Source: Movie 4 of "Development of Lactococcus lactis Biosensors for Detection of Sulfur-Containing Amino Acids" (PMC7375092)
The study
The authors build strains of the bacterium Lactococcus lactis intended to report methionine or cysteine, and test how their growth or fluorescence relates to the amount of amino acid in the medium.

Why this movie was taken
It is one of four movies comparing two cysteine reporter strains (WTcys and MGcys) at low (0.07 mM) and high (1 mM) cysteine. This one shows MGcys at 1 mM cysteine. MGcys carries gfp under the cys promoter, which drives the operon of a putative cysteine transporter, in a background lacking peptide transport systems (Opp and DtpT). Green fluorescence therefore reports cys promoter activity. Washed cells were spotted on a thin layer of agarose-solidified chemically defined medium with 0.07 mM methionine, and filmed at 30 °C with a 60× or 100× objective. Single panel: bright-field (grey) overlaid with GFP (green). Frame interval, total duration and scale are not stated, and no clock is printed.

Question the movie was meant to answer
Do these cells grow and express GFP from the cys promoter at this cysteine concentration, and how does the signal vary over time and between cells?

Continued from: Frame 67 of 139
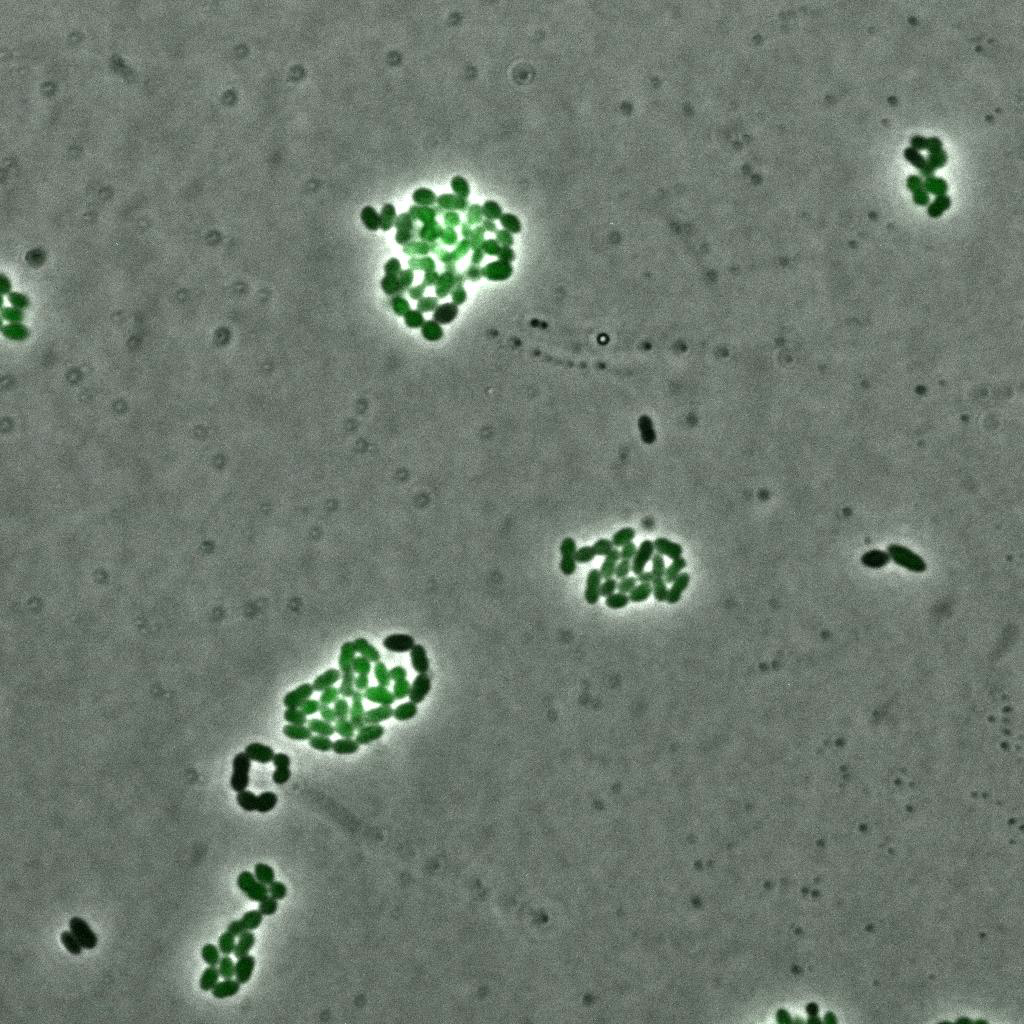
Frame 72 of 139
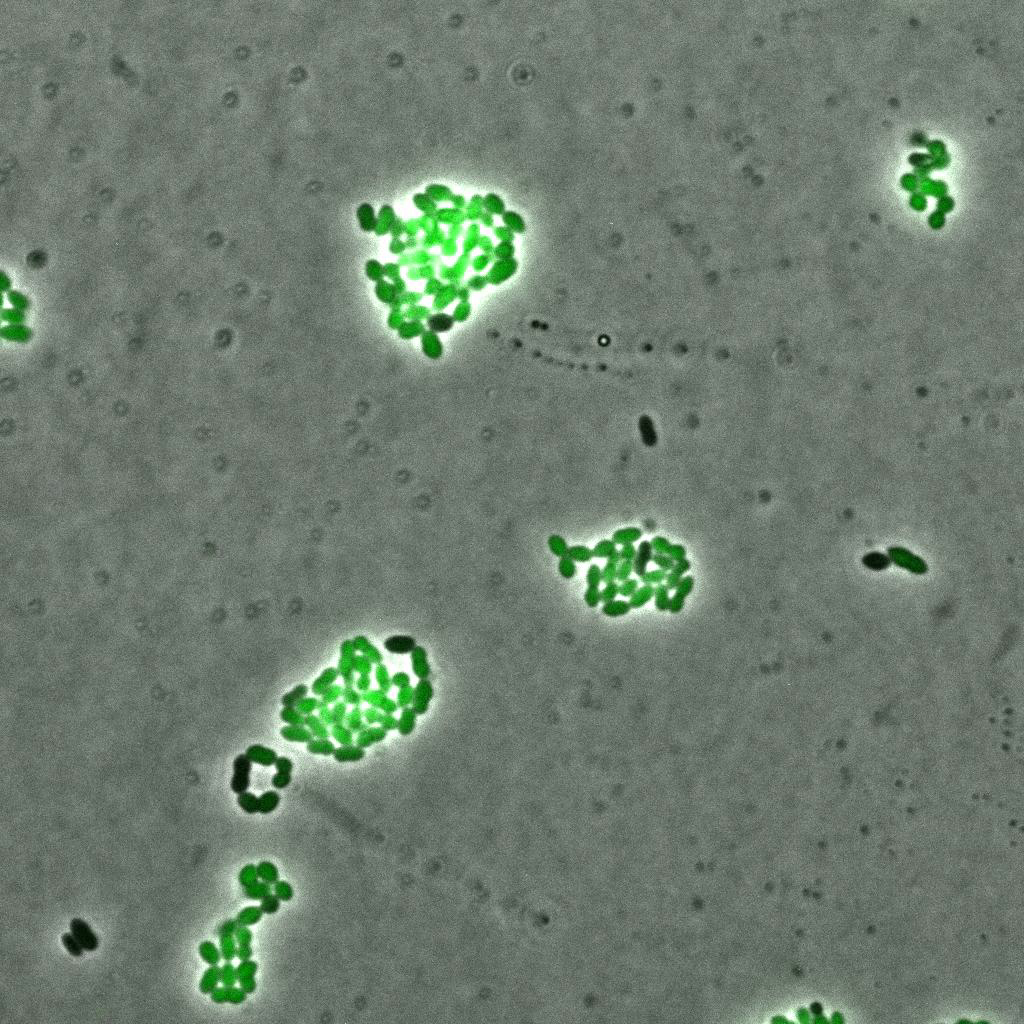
A burst of reporter accumulation now runs through almost every active lineage just as growth slows. GFP roughly doubles or more in the arc microcolony, the looped raft, the folded chain and the smaller chains within these five frames, while area growth falls to about half or less of its earlier rate. Slower dilution alone cannot explain this: in the bent pair, the GFP-positive sister more than doubles its signal while lengthening only about 4%. Because separated colonies of different sizes brighten together, a shared change is plausible, raising either cys promoter activity or GFP maturation, for instance through internal cysteine or oxygen. A gain change could contribute, but the rise is gradual and the background hardly changes.

The daughters of the pair cell beside the loop, which divided while dim, now gain GFP, supporting a delay between growth and reporter. Their partner stays much darker and undivided. Several ring cells also brighten, but one stays dark. The dark cell at the arc's margin is the original undivided end cell of the six-cell arc, which has not divided or clearly lit up. The folded chain also holds a dim cell among bright ones; it grew from one founder, so relatives can diverge. These cells may be inactive, dead or simply not expressing.

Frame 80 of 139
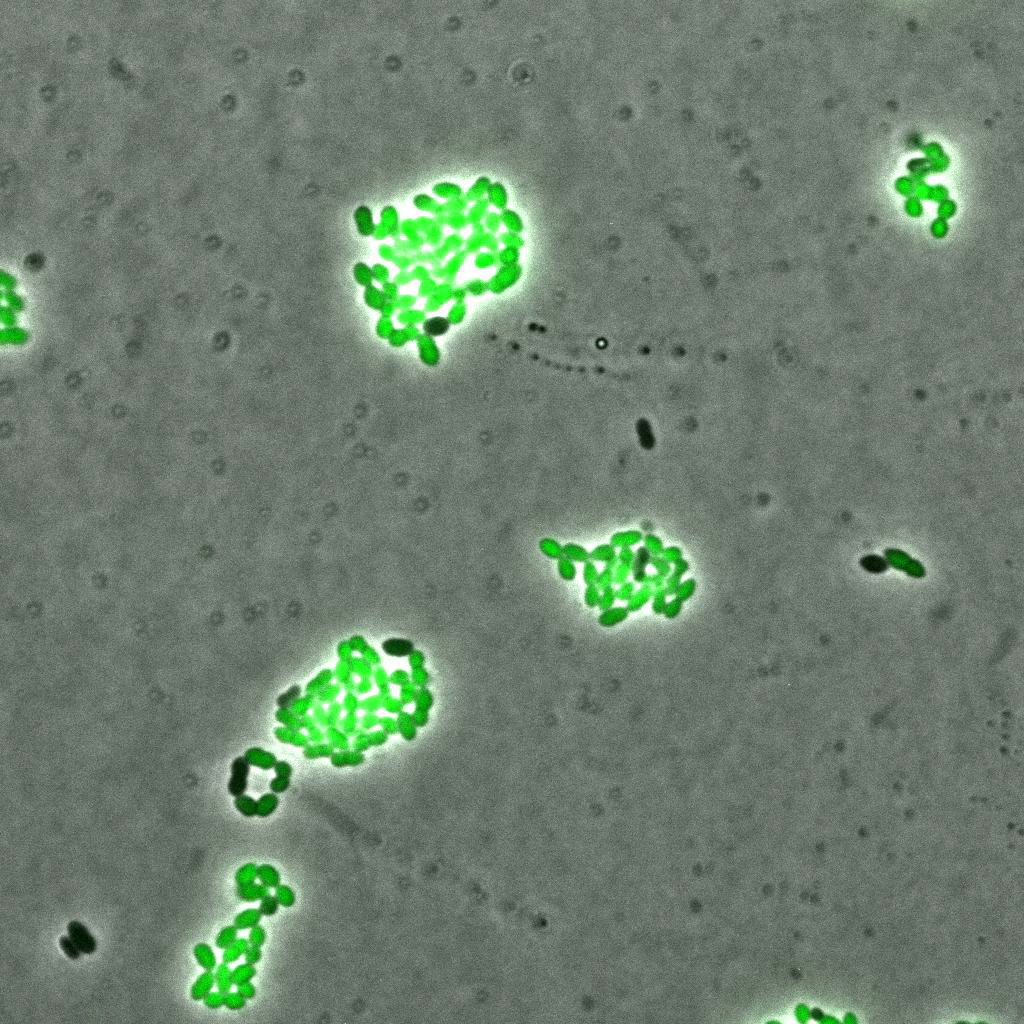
The cys reporter keeps accumulating while growth adds little, but the burst is already losing speed. The arc microcolony, looped raft, folded chain and smaller chains brighten steadily and gain modest area, up to about a fifth, with few new constrictions; by the end of the interval most add GFP at roughly half or less of the rate at frame 72. This fits continued but declining synthesis of a stable reporter as cells stop growing. The arc's centre is near display saturation, so its peak can no longer be ranked.

The bent pair's GFP-positive sister also brightens by about half and pinches further with hardly any lengthening, so the rise needs neither colony crowding nor reduced dilution. Its sister, the small pinched cell and the dark cell at the arc's margin remain dark or very dim, widening the split between active and inactive cells.

One cell on the outer edge of the looped raft goes the other way: it turns grey and narrower and loses GFP while its neighbours brighten, an early sign of damage or leakage.

So sparse a population probably cannot drain 1 mM cysteine by consumption. Cysteine oxidation, poor uptake or low internal pools remain possible, none measured here.

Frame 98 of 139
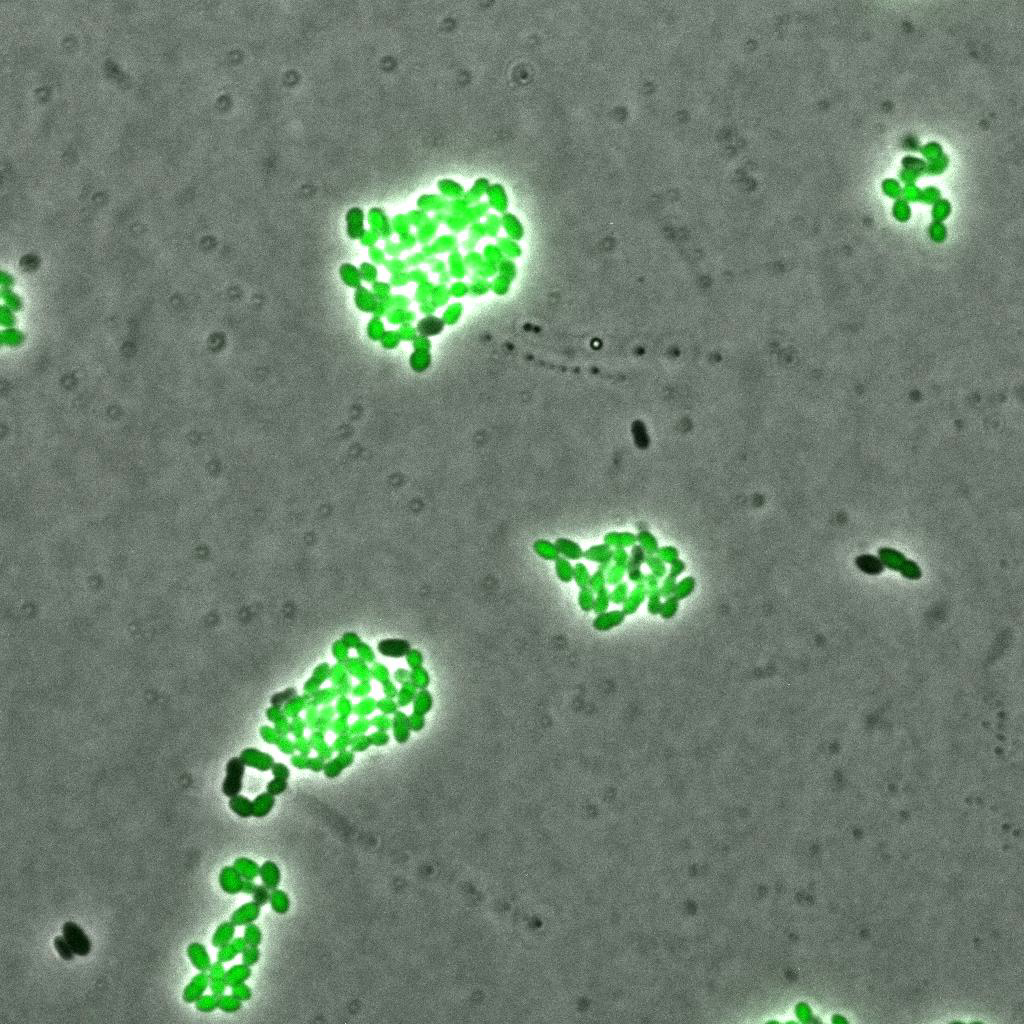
The active lineages have wound down: growth nearly stops, and GFP peaks around frames 86 to 88 and then falls by about 7 to 17% across colonies by this frame. The arc microcolony, looped raft and folded chain add little area. Much of the remaining activity looks like completion of divisions already begun: the cell protruding from the arc becomes two rounded lobes, and the bent pair's GFP-positive sister pinches into two short daughters with little lengthening. Finishing septa after elongation slows is common as bacteria approach stationary phase. Small shifts within the raft and the chain beyond the ring probably reflect these last constrictions and loosening contacts.

With so little dilution, a falling signal means GFP is being lost, bleached or quenched faster than it is made, so brightness mostly records past promoter activity. Bleaching could hide continued synthesis, and saturation hides changes in the brightest cells. The cause of arrest is unclear: a limiting nutrient, local acid, drying or light damage are possible. A cell in the looped raft, near the undivided dark partner, abruptly loses much of its GFP and turns pale near frame 95, so some cells are already failing. The small pinched cell and the dark cell at the arc's margin still do not switch on.

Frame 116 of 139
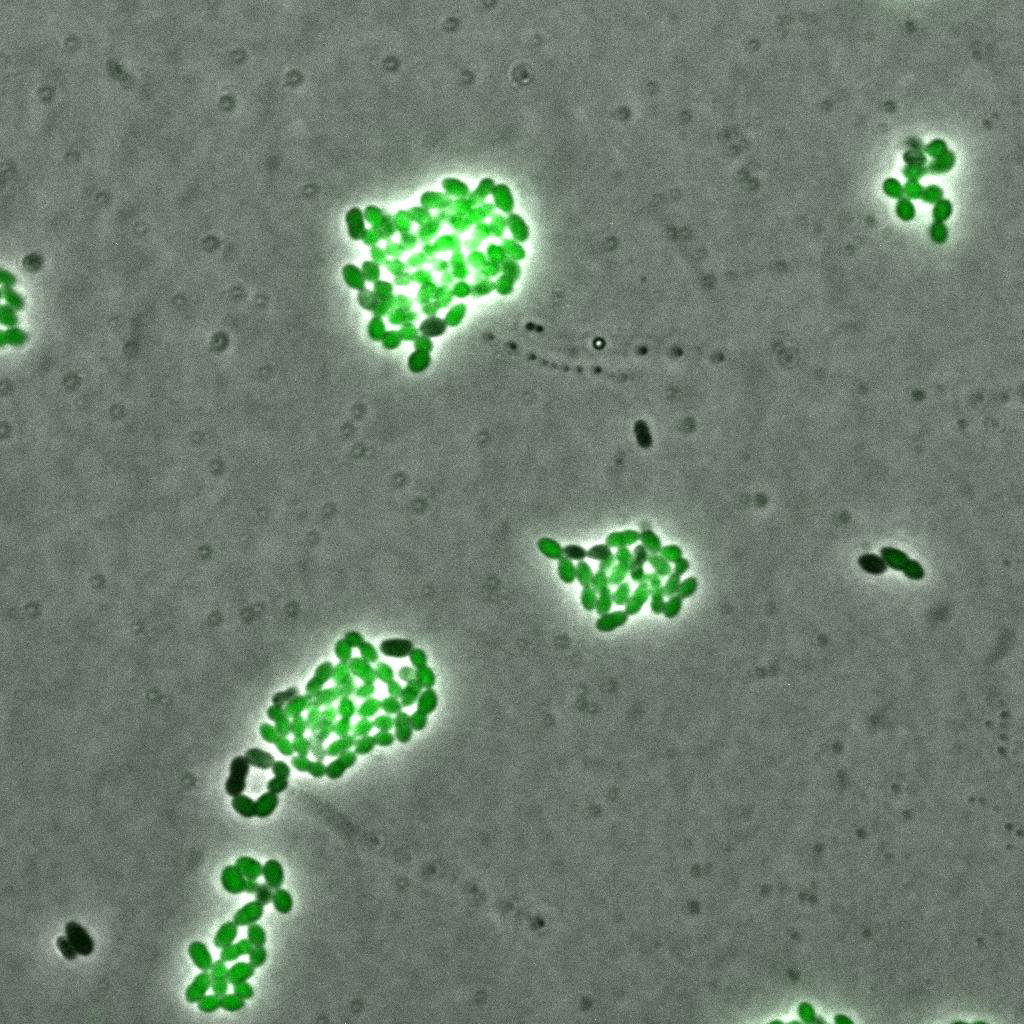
Individual cells are now abruptly losing their GFP in several colonies, probably because their envelopes are failing. The clearest is the cell at the top of the ring: between frames 107 and 108 its GFP drops by about two thirds and its dense body turns paler in the same step. Promoter shut-off would not remove stable GFP from a non-dividing cell so fast, bleaching should not spare adjacent cells, and quenching would not thin the cytoplasm, so leakage fits best there. In the folded chain, the cell next to the protruding tip goes dark within a few frames and its neighbour follows, becoming narrower but staying fairly dense, while the tip cell stays bright; leakage with loss of turgor or acid quenching could both explain that. A cell at the arc's edge fades and pales around frame 100, and one in the raft near the ring begins to do so late in the interval. Autolysins or prophage can lyse starved lactococci, but neither is tested here.

The remaining cells barely grow, and GFP keeps fading gradually across separate colonies. Bleaching or falling internal pH, with little new synthesis, could explain this. The dense, small pinched cell still looks intact and inactive.

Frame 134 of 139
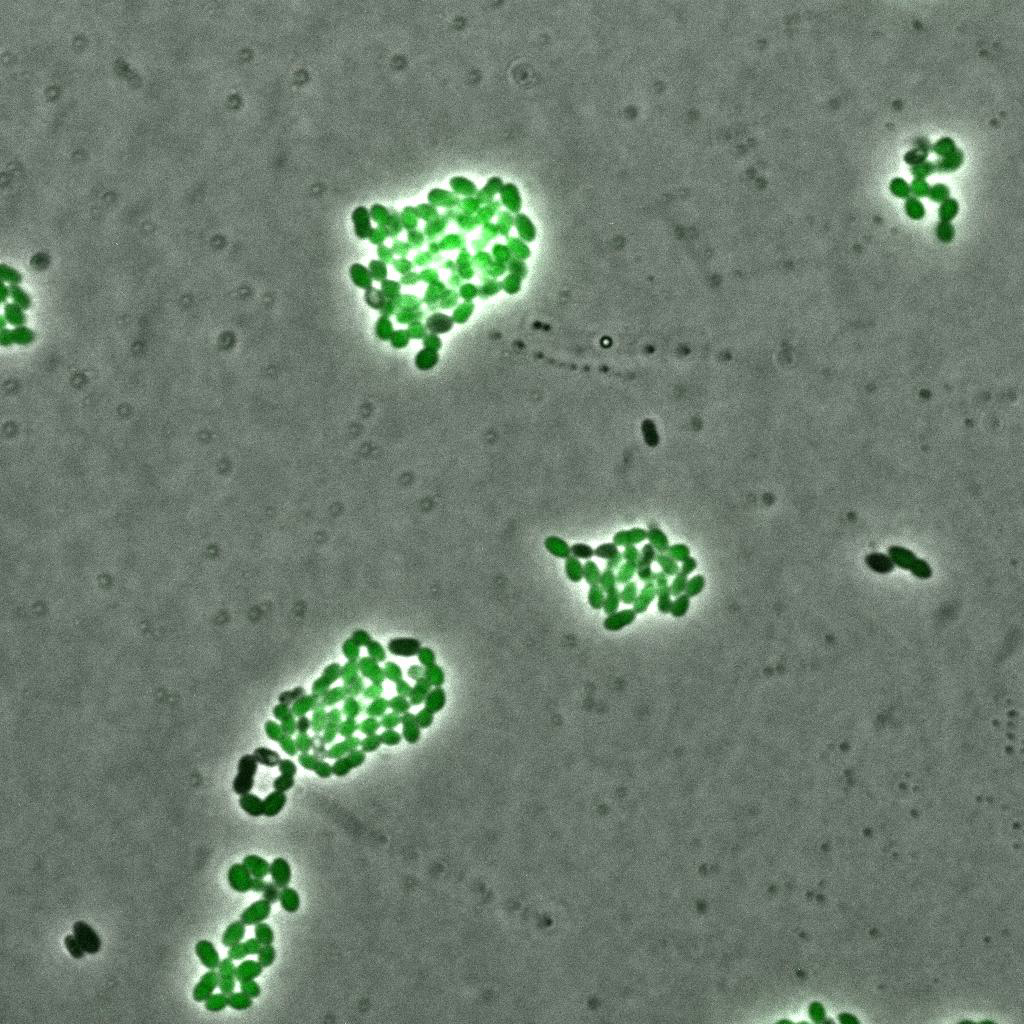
Cell death is probably spreading one cell at a time, and the cells already failing now look more clearly lysed. The affected cells at the top of the ring and at the arc's edge have become pale or hollow-looking ghosts, like the already grey cell in the far-side chain. Since a cell's darkness in bright-field reflects dense cytoplasm, losing it together with GFP supports leakage through a broken envelope over quenching alone. In the looped raft, a cell near the ring loses its GFP around frames 118 to 120 and stays dark and dense, while a neighbour that had begun to fade earlier thins to pale grey. This grouping could reflect shared ancestry, local autolysin release or chance. The two dark cells in the folded chain have not paled, so partial leakage or quenching remains possible there.

Intact cells do not visibly grow, and their GFP keeps falling across separate colonies, including the arc's formerly saturated centre. Without dilution, this points to bleaching, internal acidification or slow GFP loss outpacing synthesis, and does not show that cysteine has repressed the promoter again. The small pinched cell and the raft's undivided dark partner stay dense, unlike the ghosts.

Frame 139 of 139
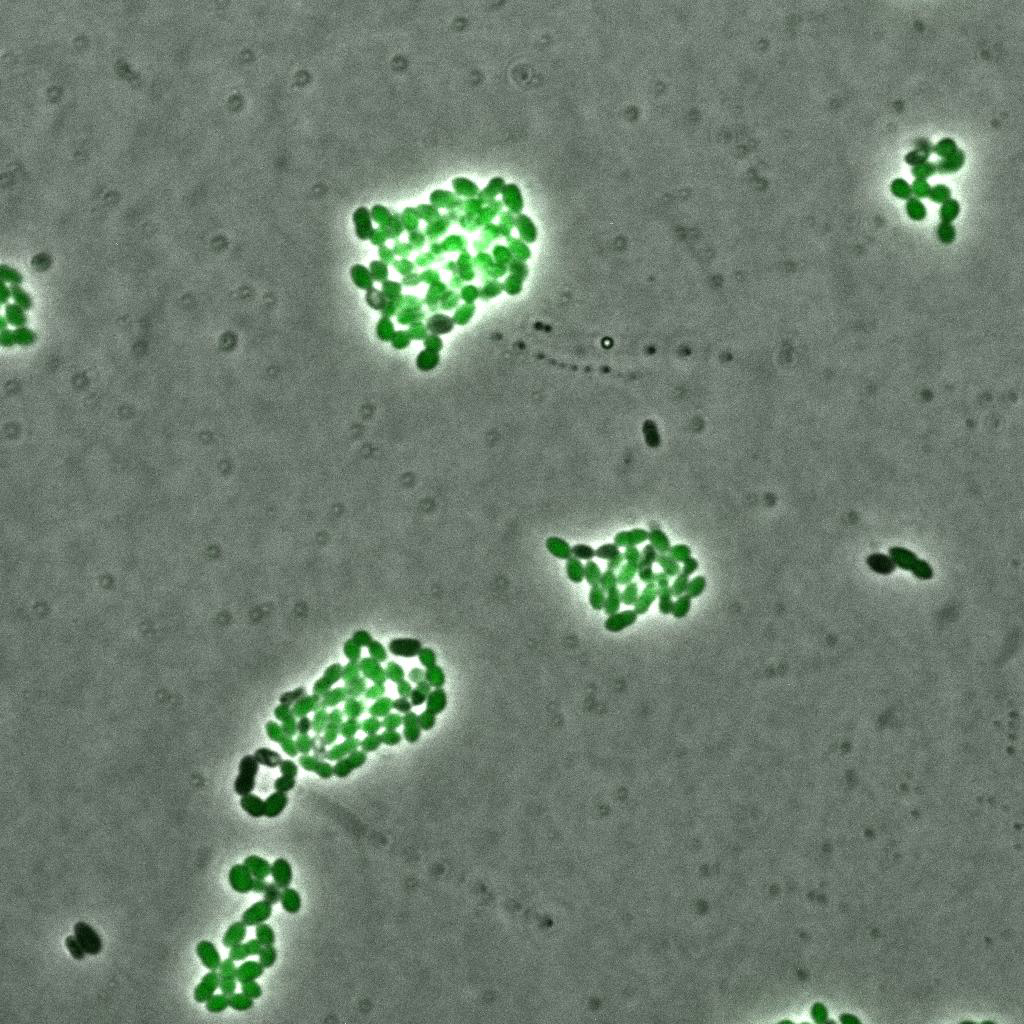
Cells are still failing one at a time in an otherwise arrested population. In the looped raft, two cells that were full of GFP go dark within these five frames, beside a cell that has already paled. They remain dense in bright-field, so this is GFP loss without clear loss of cell contents. It could be an early stage of lysis, or quenching in a de-energised, acidified cell. Their position next to the failing cell weakly supports local spread, for instance of released autolysin, but shared ancestry is equally possible.

Other cells neither grow nor divide, and GFP drifts only slightly lower.

Over the whole movie, MGcys grows at 1 mM cysteine, and most multiplying lineages express GFP, with delays and unequal levels. High external cysteine therefore does not keep this promoter off here. Whether it reduces expression needs the 0.07 mM movie. The late decline and cell-to-cell failures should not be read as changes in promoter activity.

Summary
MGcys cells lack Opp and DtpT, so they probably depend mainly on imported free amino acids; GFP reports activity of the promoter that normally drives a putative cysteine transporter. Sparse pairs and chains show at most a trace of GFP at frame 1 and finish earlier divisions by frame 19. GFP is clear in one growing cell by frame 37. By frames 51–67, attached sisters hinge, buckle and pack into microcolonies, and most multiplying lineages accumulate GFP, often after growth begins. From about frame 65, GFP accumulation per cell area rises several-fold in all tracked lineages just as growth slows. One sister that barely lengthens brightens about fivefold between frames 64 and 72, so reduced dilution alone cannot explain this burst. It slows by frame 80, and GFP peaks around frames 86–88. Growth has nearly stopped by frame 98, and GFP is already declining, perhaps through bleaching or internal acidification. Single cells abruptly lose GFP, one by about frame 74 and more from frame 95, and some become pale ghosts, which suggests lysis. A few founders never multiply. No frame interval is given, so real rates are unknown.

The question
The movie answers this partly. It clearly shows MGcys growing and expressing GFP at 1 mM cysteine (frames 37, 51, 67, 80). Signal rises until about frames 86–88, then roughly halves by frame 139. It differs between lineages, between sisters and between neighbours: the bent pair has one positive and one dark sister, the small pinched cell stays dark throughout, and the undivided end cell of the first arc survives as a dark cell at the edge of a bright microcolony. Growth and GFP usually go together, with delays, but not strictly. The movie cannot show whether cysteine lowers expression. The companion MGcys movie at 0.07 mM also rises late (about frames 60–78) and then fades, but its display scaling differs and its colonies grow larger, so levels cannot be compared. GFP amount also reflects dilution, maturation, saturation and loss, so neither the rise nor the decline measures promoter activity directly.

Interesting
The burst of GFP comes as growth slows, across colonies of different sizes and in a nearly non-growing cell. Promoter derepression, better GFP maturation as oxygen demand falls, or a gradual imaging change could cause it. A similar rise at 0.07 mM cysteine makes draining of 1 mM cysteine an unlikely cause. A constitutive second reporter in the same cells would separate these.

Sisters adopt different states. One bent-pair sister gains GFP and later divides; the other stays dark and undivided. This could reflect dormancy, damage or unequal protein-making capacity. The difference is clear, its cause is not. A viability dye, then fresh medium, would help.

Cells lose GFP abruptly, sometimes beside other failing cells. In the ring, GFP and cell density fall together within one frame (107–108), so envelope failure is likely; it is less certain in cells that stay dense. Local autolysin release could explain the clustering, as could ancestry or chance. Propidium iodide, autolysin (acmA) and prophage-cured mutants, and lineage-based spatial statistics would help.

